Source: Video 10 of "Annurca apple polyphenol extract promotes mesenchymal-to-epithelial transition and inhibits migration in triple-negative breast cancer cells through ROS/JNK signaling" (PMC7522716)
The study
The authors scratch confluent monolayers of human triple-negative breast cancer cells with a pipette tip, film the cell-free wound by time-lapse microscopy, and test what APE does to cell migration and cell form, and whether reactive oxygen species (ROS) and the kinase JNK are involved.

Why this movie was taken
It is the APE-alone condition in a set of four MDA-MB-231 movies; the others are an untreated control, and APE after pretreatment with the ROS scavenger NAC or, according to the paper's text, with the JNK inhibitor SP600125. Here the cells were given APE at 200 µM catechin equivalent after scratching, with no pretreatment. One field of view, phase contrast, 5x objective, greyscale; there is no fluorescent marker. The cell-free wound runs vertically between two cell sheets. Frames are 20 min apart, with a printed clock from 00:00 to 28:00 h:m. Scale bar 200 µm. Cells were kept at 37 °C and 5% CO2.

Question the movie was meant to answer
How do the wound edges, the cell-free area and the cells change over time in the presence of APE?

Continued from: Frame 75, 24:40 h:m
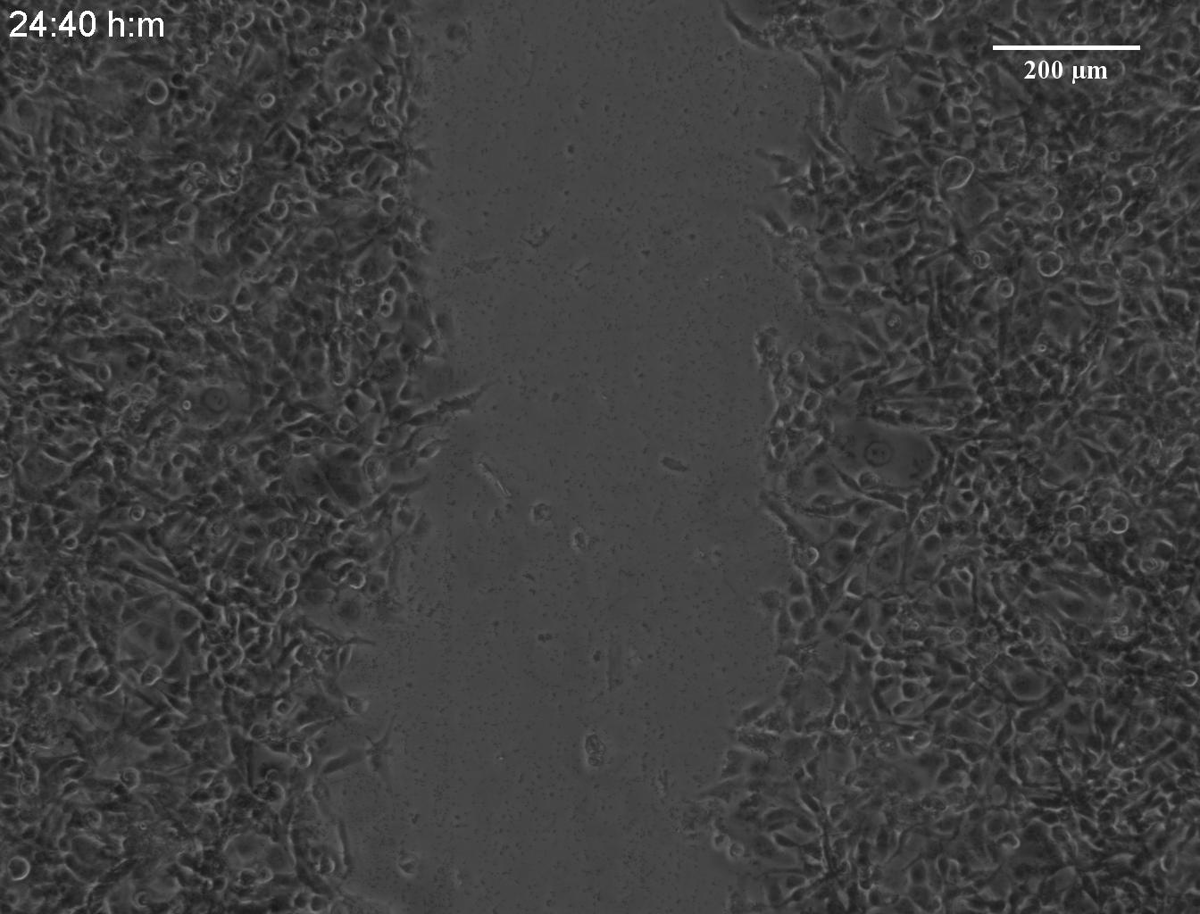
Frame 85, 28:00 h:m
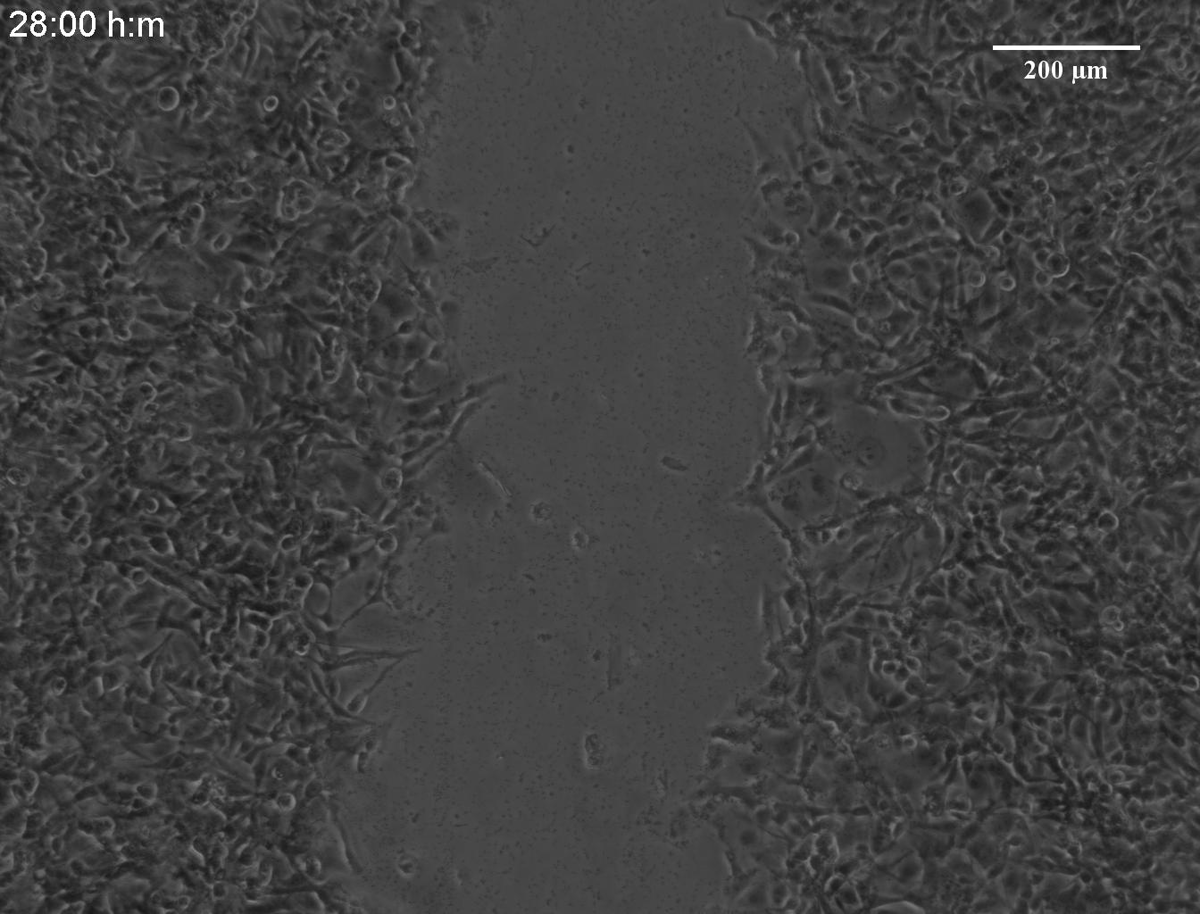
The cells end the movie still invading under APE, at about the same slow average pace as before, roughly 10 µm of closure per hour; the narrowest gap falls to about 360 µm between cell tips. The left spindle group gains about 25–30 µm. Lower on that side, slender cells hold out long processes, one roughly 60 µm ahead of the earlier edge and mostly there by 26:20, so protrusion again precedes the cell bodies. The long-lived round cell there also sends a long process into the wound by 26:20, so it was alive and able to polarise again. On the right, more cells crowd into the notch above the outpost, and stretched cells just below it converge on a pointed new leader, probably sharing tension there.

Thin cells also give ground. Below the middle of the left front, a very flat cell is lost from view by about 26:00, and stretched cells are left bordering a concave bay. The withdrawal comes with an unusually large shape change across both sheets between 25:40 and 26:20, shared with the companion pretreated movies, so a disturbance or recording pause may have contributed.

Two round cells near the left margin persist throughout this interval, so delayed mitosis or poor adhesion remain possible. The giant flat cell on the right stays well spread.

Over 28 h, APE neither stops migration nor causes mass detachment, but the wound stays open. Only comparison with the control can show whether APE slowed closure, and with the inhibitor movies whether ROS or JNK contribute.

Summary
MDA-MB-231 cells facing open substrate polarise, protrude (probably by Rac-driven actin), grip and contract. Under APE this programme runs, but unsteadily. At 00:00 two cobblestone sheets face a gap roughly 0.9 mm at its narrowest. By 02:00 both margins are serrated with tapered cells. By 05:20 cells even far behind the edge are angular or spindle-shaped, and more are round. The average gap closes at about 30 µm per hour in the first 2 h, about 40 from 02:00 to 06:00, about 15 by 10:00–12:00 and about 10 after 16:00. Leading cells advance in bouts, repeatedly rounding, retracting or stalling, while others respread. From about 10:40, stretched cells form arcs along the right margin, bordering pockets of apparently bare substrate that largely fill by 24:40. Some cells divide: one on the upper right front rounds by 09:00, is a pair by 09:20 and has spreading daughters by 10:00. The narrowest gap is about 690 µm at 05:20, 550 µm at 10:40, 460 µm at 16:40 and 360 µm at 28:00.

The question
This movie answers the descriptive question clearly. Both sheets invade the wound under APE, fastest in the first 6 h and then increasingly slowly, and the wound stays open. The average gap is about 0.99 mm at 00:00, 0.66 mm at 10:40 and 0.46 mm at 28:00. Most cells stay attached.

The companion movies allow only a cautious comparison, with one field each. The untreated wound started narrower, 0.55 mm, and had largely closed by about 24:40, so percentage closure would mislead. In micrometres, the untreated gap closed at about 24 µm per hour up to 10:40 and 21 from then to 16:40, against about 31 and 14 with APE. APE cells were therefore not slower at first, but slowed later. The fields pretreated with NAC or SP600125 slowed in a similar way over those hours, so they show no obvious rescue of speed. Rounded cells are at least as common in the control, and its deep cells also lose some of their cobblestone order, though less clearly by eye. Bursts of shape change at 01:40–02:00, 19:40–20:00 and 25:40–26:00 are shared by the three APE movies, which points to handling or recording pauses. No movie measures ROS or JNK directly.

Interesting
Very flat cells with large nuclei sit among ordinary cells. One near the right outpost can be followed from 00:00 to 28:00, and similar cells are present in the control at 00:00, so APE did not make them. They could be polyploid giant cells. Their spread form is clear, their ploidy is a guess. DNA staining would test it.

Some cells stay spherical for hours and recover. A tapered cell low on the left gives way to a lone sphere by 13:00, which becomes a teardrop on a stalk by 20:00 and sends a long process into the wound by 26:20. Another sphere lasts about six hours before becoming two-lobed at 11:20. Rounding may mix mitotic delay, reversible adhesion loss and death; APE makes this line accumulate in G2/M in other work (PMC6736874), but the control's many round cells warn against crediting APE. I am confident of the varied fates, less so of the causes. A histone reporter, an adhesion marker such as paxillin and a caspase dye would separate them.

Thin strands of cells link leaders and enclose pockets (16:40–20:00), although contacts in this line are weak. The strands may carry tension and divert movement along the margin. The geometry is clear, the tension only inferred. Laser cutting a strand and measuring recoil, or inhibiting myosin II, would test it.

